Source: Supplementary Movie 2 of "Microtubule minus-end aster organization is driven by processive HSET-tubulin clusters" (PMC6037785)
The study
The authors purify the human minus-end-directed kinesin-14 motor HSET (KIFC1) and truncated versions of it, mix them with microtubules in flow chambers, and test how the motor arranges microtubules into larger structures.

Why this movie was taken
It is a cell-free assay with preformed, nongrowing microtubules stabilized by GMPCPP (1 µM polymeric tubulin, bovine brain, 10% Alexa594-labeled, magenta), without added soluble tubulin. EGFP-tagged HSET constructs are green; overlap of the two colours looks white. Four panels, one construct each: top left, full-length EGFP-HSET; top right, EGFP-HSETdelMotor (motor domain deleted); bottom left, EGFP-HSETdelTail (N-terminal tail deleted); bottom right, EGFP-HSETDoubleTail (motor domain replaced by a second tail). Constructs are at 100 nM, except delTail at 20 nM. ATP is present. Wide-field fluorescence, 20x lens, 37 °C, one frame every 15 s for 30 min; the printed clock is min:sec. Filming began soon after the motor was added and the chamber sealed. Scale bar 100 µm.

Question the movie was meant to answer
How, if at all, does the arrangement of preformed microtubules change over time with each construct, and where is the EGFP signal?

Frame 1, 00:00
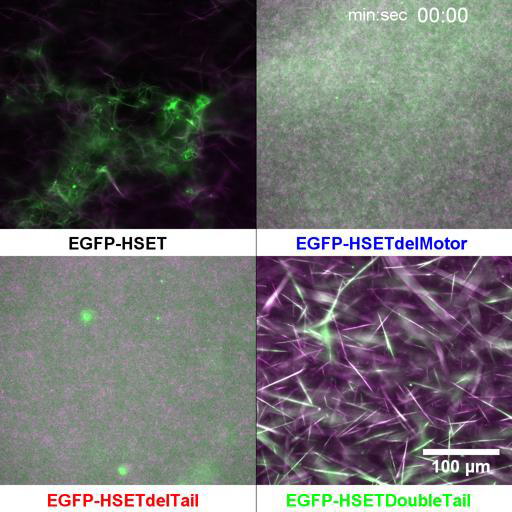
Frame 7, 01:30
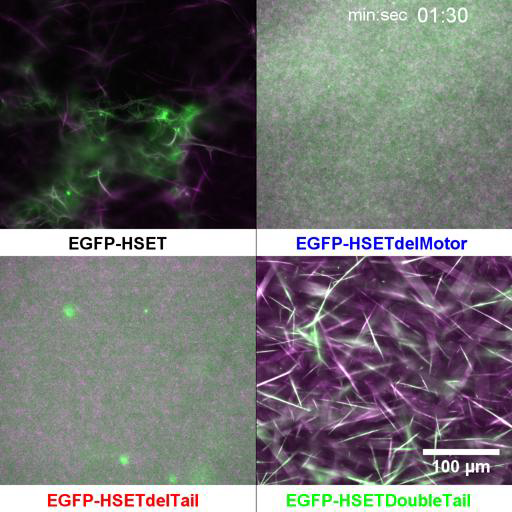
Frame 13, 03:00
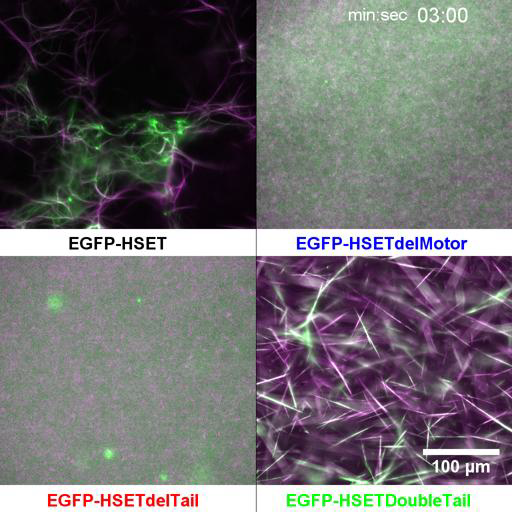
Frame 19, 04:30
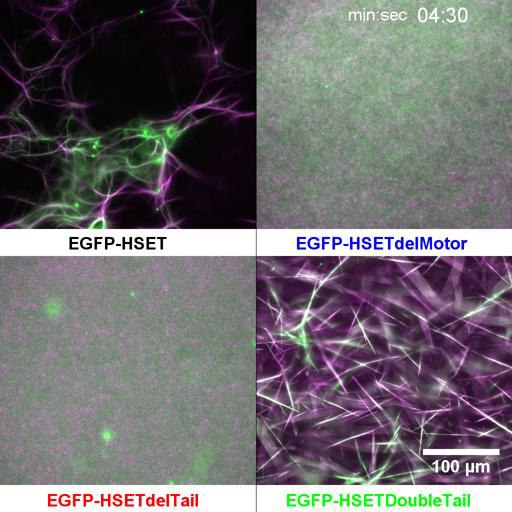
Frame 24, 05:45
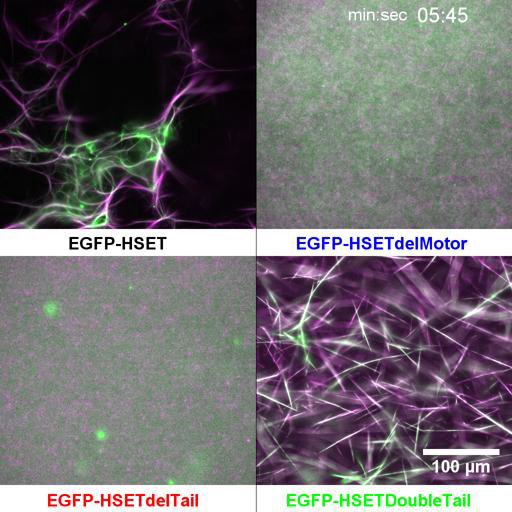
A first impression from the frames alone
EGFP-HSET stays very unevenly shared between connected bundles for 30 min. Seen: the core and knots are EGFP-rich from the first frame while connected outer cables remain microtubule-rich and EGFP-poor to the end, although all lie in one network. The poor bundles still bundle, zip and move inward. Established: HSET binds microtubules by both tail and motor. Inference: either crosslinking motors exchange very slowly, so initial mixing is remembered, or motors are moved to and kept at knots. It also suggests that few motors are enough to hold and pull a thick bundle.

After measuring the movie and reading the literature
Motor protein stays unevenly shared across microtubule cables
In one recording without free tubulin, microtubule bundles that start with much of the motor HSET tend to stay motor-rich relative to their connected neighbours while the network shrinks, although the richest patches are diluted in the first ten minutes.

The test that would decide the mechanism, FRAP or late addition of a second-colour motor, was not done, and there is no second no-tubulin movie: Movie 6 'No tubulin' is the same recording. What follows is pattern, not exchange rate.

The unevenness is real in that one recording. A core and knots are rich in EGFP from the first frame, while outer cables bright in tubulin stay dim. With background and saturated pixels removed, the motor-to-microtubule ratio spans about 12-fold at frame 62, its spread going from SD 0.70 to 1.16 and back to 0.92 log2 units. The DoubleTail crosslinker stays at 0.32-0.39. One cable keeps a ratio gradient to frame 110.

Following bundles by optical flow, the ratio at frame 1 predicts that of the same material ten minutes later (rho 0.63-0.69, against a null of -0.40 to 0.21), and frame 42 predicts frame 83 with rho 0.87. Several results weaken this. The richest quartile loses about 1.1 log2 units in ten minutes. Untracked pixels already give 0.59. In the rescaled copy of the recording, dropping dim green pixels lowers rho from 0.72 to 0.50. No material was tracked past frame 100.

Across reactions, 2 of 4 keep the memory at ten minutes: this one, and 2 uM tubulin (0.68, or 0.58 above the green floor). With 20 uM tubulin it is 0.16 and with motor-coated quantum dots 0.09, although frame-to-frame agreement there is 0.92 and 0.78. These movies differ in starting evenness and display, with one recording each, so the cause of the loss is untested.

Uneven early loading with slow net redistribution fits best. The paper's single-motor diffusion (6.3e4 nm2/s) implies about 15 um in 30 minutes, much less than the cable, so persistence is largely expected. A long-dwelling tail, as modelled in PMC9388136, points the same way. Local rebinding or preference for certain overlaps could look the same; transport to knots is less likely, because the knots are there at the start. Whether few motors can pull a thick bundle cannot be judged.

The paper prints this field in Figs 1c and 4a and plots only tubulin contrast (Supplementary Figs 1e, 4a). Its separate colchicine no-tubulin stills are patchy too, while the nocodazole stills look more even. Left as new is a modest material-memory measurement, in two reactions.

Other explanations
1. Motors transported to and trapped at knots, about 15% as main cause. For: spread widens from 0.70 to 1.16 over 15 min. Against: rich areas exist at frame 1 and their ratio falls; single HSET shows no directed runs without tubulin. 2. Cooperative or overlap-dependent binding with fast exchange, about 15%. For: kinesin-14 is described as enriched in overlaps. Against: brightness-matched bundles differ. Overlap polarity is not visible, so this is not excluded. 3. EGFP-HSET aggregates trapping filaments, about 7% as main cause. For: very green clumps with little tubulin signal at frame 1. Against: smooth gradients on cables; >2-step particles rare at dilution, though that was not tested at 100 nM in this buffer. 4. Display, focus, saturation or bleaching artefact, about 3%. Two scalings of the same recording agree in sign; saturated pixels removed; DoubleTail is far more even.

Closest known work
Nearest: PMC9388136 (opened in passages). Same: HSET contracts microtubule networks, and a model with a tail dwell time 500 times the motor's. Differs: growing microtubules, HSET unevenness as gathering at aster centres; no tracking of motor ratio on material in the passages read. What is left as new is only that tracked ratio memory, in 2 of 4 reactions. PMC6037785 (source, opened in passages): same field printed, unevenness not measured. PMC6198040 (opened): HSET asters and contractile networks, overlap enrichment; dynamic microtubules. PMC9835929 (opened): kinesin-4 on stabilised microtubules gives motor-rich sheets and motor-poor fringes by tip accumulation. PMC13265731 (opened): IFT-induced HSET oligomerisation; no turnover data in what I read. PMC5992172 (keyword search without match; abstract): diffusive kinesin-14 tails. Searches on kinesin-14 turnover or uneven loading gave no direct match.

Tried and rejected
Thickness or saturation as cause: memory survives partialling and exclusion. Tracking drift as its cause: forward-backward check and shifted-map null. Noise as the reason for memory loss in 20 uM tubulin or QDots: frame-to-frame rho 0.92 and 0.78, so not noise alone. Green floor as cause of memory: reduces rho (0.72 to 0.50; 0.68 to 0.58) but does not remove it. Movie 6 'No tubulin' as replicate: same recording. Fully frozen pattern: rejected by early convergence. DoubleTail as memory control: weak, ratio spread only about 0.35; rho 0.28 for frames 1-42, 0.78 for 21-42. Cable persistence as proof of slow exchange: rejected, lattice diffusion is too slow to flatten it anyway. Simple switch by any soluble tubulin: goes against 2 uM data.

